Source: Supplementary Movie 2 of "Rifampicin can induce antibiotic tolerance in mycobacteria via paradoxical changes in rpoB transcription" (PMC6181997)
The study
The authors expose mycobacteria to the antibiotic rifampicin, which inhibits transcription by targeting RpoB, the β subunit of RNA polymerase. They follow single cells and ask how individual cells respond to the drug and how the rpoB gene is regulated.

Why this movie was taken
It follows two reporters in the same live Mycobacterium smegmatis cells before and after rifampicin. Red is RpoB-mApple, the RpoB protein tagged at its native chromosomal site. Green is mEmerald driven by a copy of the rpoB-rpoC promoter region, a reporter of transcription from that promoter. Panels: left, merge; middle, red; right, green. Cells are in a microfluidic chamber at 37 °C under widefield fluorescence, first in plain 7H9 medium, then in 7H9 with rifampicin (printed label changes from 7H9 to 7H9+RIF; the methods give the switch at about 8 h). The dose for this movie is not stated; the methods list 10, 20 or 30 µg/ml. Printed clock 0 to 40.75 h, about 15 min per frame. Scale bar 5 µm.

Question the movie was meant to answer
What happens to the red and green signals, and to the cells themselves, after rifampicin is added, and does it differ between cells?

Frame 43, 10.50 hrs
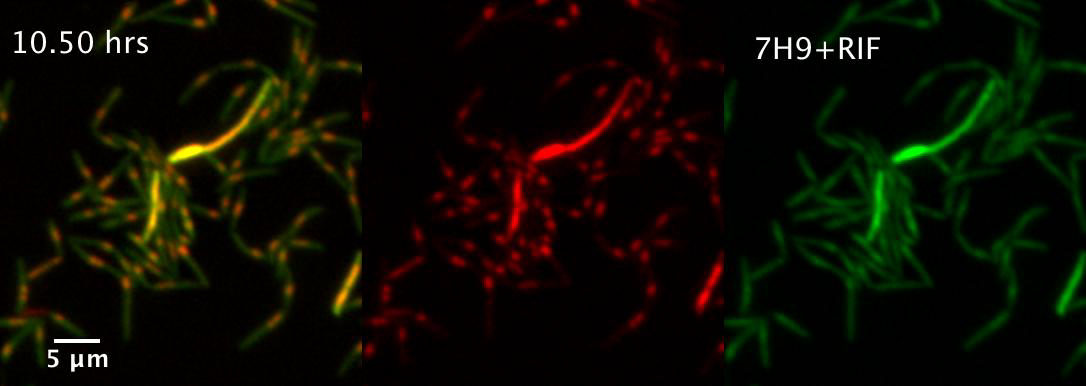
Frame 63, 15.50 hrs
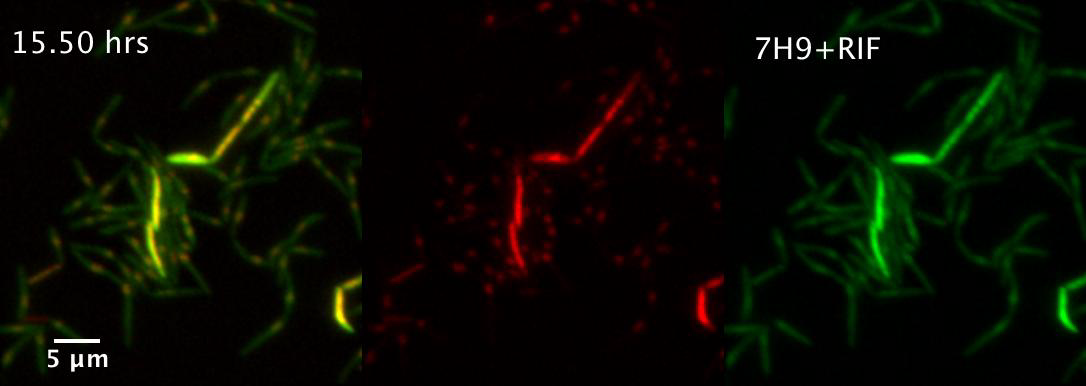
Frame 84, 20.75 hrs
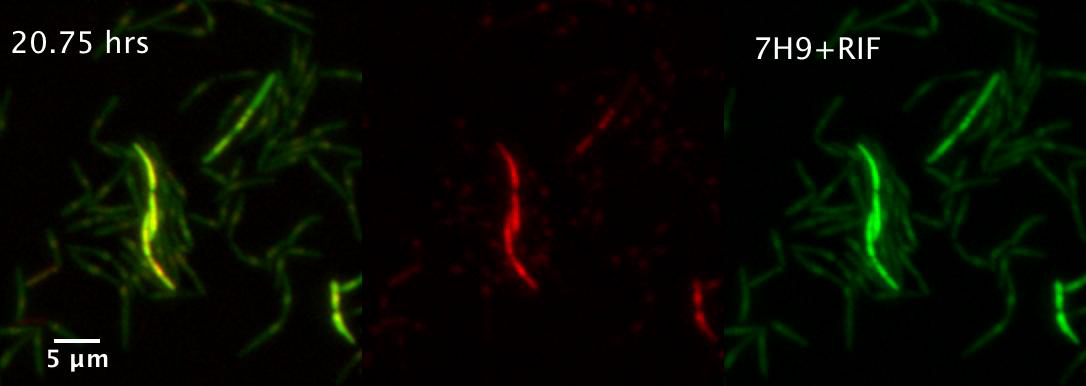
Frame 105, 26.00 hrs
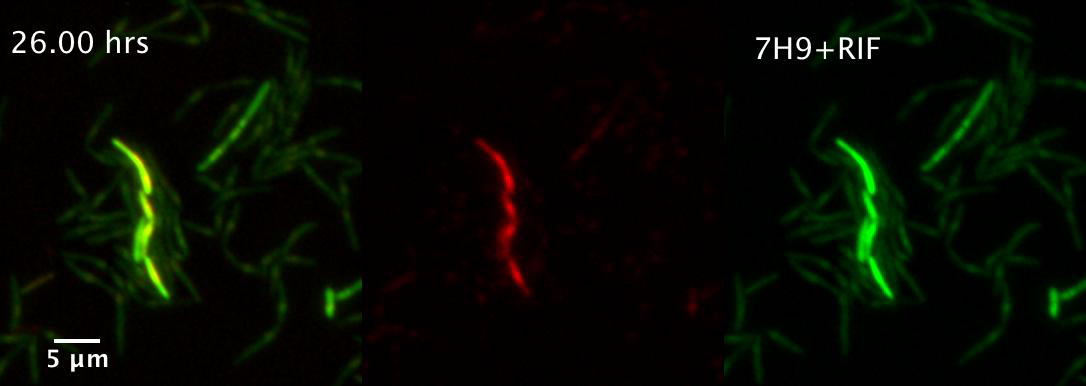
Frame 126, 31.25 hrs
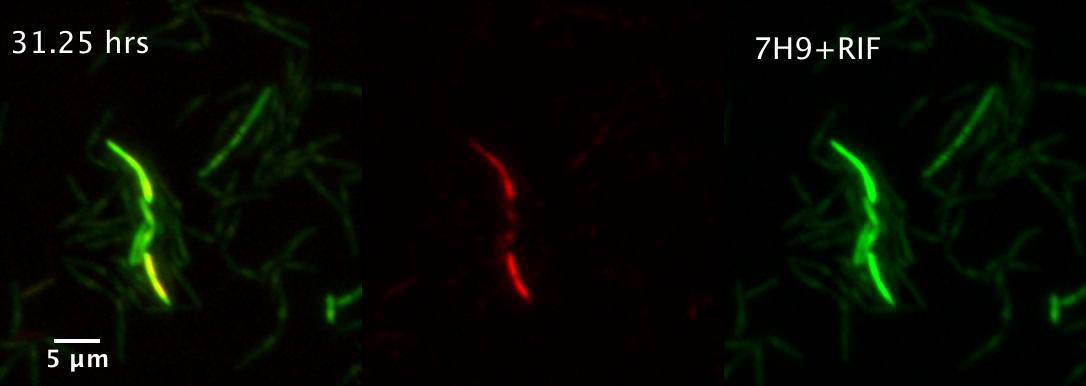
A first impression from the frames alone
A cell that lost its soluble reporter keeps RpoB-mApple longer than intact arrested cells. Seen: this rod loses nearly all mEmerald within one frame (9.75 to 10.00 h) and keeps its shape. In the merge it still looks reddish-brown at about 18.5, 24 and 30 h, with faint later traces, while intact arrested neighbours have faded to mostly mEmerald. Known: all cells in the field receive the same illumination, so bleaching alone should not spare one. Inference: if the membrane was breached, ATP and soluble proteases would also be lost. The RpoB fall in intact arrested cells could then be partly active, energy-dependent degradation, and this cell is an accidental bleaching control. Autofluorescence of a dead cell in the red channel is the main rival.

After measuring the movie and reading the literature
One leaked cell keeps its red-tagged RNA polymerase
Under rifampicin, one bacterium suddenly lost its free green protein but kept much of its red-tagged RNA polymerase signal, which then faded more slowly than in seven arrested neighbours; a second cell that kept its green protein also faded slowly, so leaking is not a sufficient explanation and the cause is untested.

What cannot be tested comes first. Without an untagged strain, a membrane dye, protease depletion or a light-dose series, this movie cannot say why the red signal of one cell lasts longer than that of another.

What can be seen is narrower than the first reader wrote. Most arrested rods gather RpoB-mApple into compact spots and lose it at about 0.12-0.14 per hour (seven rods, frames 42-97), close to the arrested cell in Supplementary Fig. 13a. One rod loses its mEmerald in a single frame, 9.75 to 10.00 h, keeps its outline, and its red spreads from a spot to an even fill. Its red also steps down by about a third, partly through a brief focus dip. Afterwards it fades at 0.081 per hour, and by about 35 h it is two to five times brighter than the seven. Spill from the rod below cannot explain this, since that rod fades faster.

The striking reddish-brown rod at 18-30 h is a different cell, which never loses its green. At 4.0 h it dims in both colours and its red flattens. It then fades at 0.072 per hour while the others fade at 0.115-0.183. These two are the only whole-rod outliers in a field-wide red/green map. So slow fading appears in two rods, and only one of them leaked. Loss of the nucleoid pattern is what they share.

Several measurements weaken an active-degradation reading. The second rod runs at 0.120 per hour over frames 42-60, closer to the others. In the earliest core window the leaked rod is barely slower than the slowest neighbour. Fits allow a floor of about 7 grey levels in both rods, as dead-cell autofluorescence would give, though the decaying part stays slower. A third rod that leaked near 25 h keeps only a faint residue. In Movie 1 two abrupt red losses leave little behind.

The nearest paper opened, on isoniazid in M. smegmatis, sorts lysed from intact dead cells but follows no polymerase. The source paper plots lysed cells and non-growers that lost green (Fig. 3d, Supplementary Fig. 15b) without following their red.

My conclusion: the slower fading is real in these two rods. Continued active loss of RpoB in the seven neighbours is possible, at about 0.3; autofluorescence and altered mApple behaviour are each about as likely.

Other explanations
1. Red autofluorescence of dead cells, probability of main cause 0.3. For: exponential-plus-constant fits give floors of 7.2 (L), 7.3 (D), 2.6 (mean of six neighbours); E keeps 5-7; a neighbour curve plus a fading extra term fits L best (rms 1.31). Against: the decaying part stays slower with the floor allowed (0.106 and 0.114 against 0.162/h), and D is slow over frames 18-38 while bright. 2. Changed mApple brightness or bleaching after death (pH, redox, release from DNA), 0.3. For: slow fading begins with redistribution in both rods. Against: the dim nucleoid-free tail of rod K does not fade more slowly than its neighbours early on (0.165/h, frames 42-56), so being off the nucleoid alone is not enough in a green-filled cell. 3. Spill, focus, tracking, 0.1. The spilling neighbours fade faster, but the frame 39-41 focus dip does blur L's step. 4. Uneven illumination: rods A, V and E beside L and D fade fast, so unlikely.

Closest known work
Nearest opened: PMC5589797, M. smegmatis in microfluidics under isoniazid, with lysed, intact PI-positive, and intact PI-negative GFP-bright non-growing cells. Same: leaked and intact death forms in single cells. Differs: no RNA polymerase fusion and no decay comparison in the passages read. PMC6181997 (source, opened): fading of RpoB-mApple and lysis; no post-leak decay. PMC13484751 (opened, short record only): phage lysis with GFP loss and PI uptake; no retained nucleoid protein. Seen as abstracts only: PMC4488752 (rifampicin and nucleoid/polymerase distribution in E. coli), PMC8820732 (Clp and CarD in mycobacteria), PMC5007472 (PI perfusion). Left as new: slower RpoB-mApple fading after an abrupt event in two rods, one leaked and one not.

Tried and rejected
Spill from the adjacent rod as the source of L's retained red (it fades faster). Panel offset (0 px). Duplicate frames (none in frames 14-45). One-frame green-loss search: most hits are moving bright cells; the bright cell that vanished at frame 79 left no red ghost and may have moved. Neighbour curve plus constant floor leaves systematic residuals for L and D. Rod E as a replicate: too near the floor, late tracking doubtful. D shrinkage at frame 17: not resolvable. More replicates: none found in the red/green map. Literature: ten searches, no match.

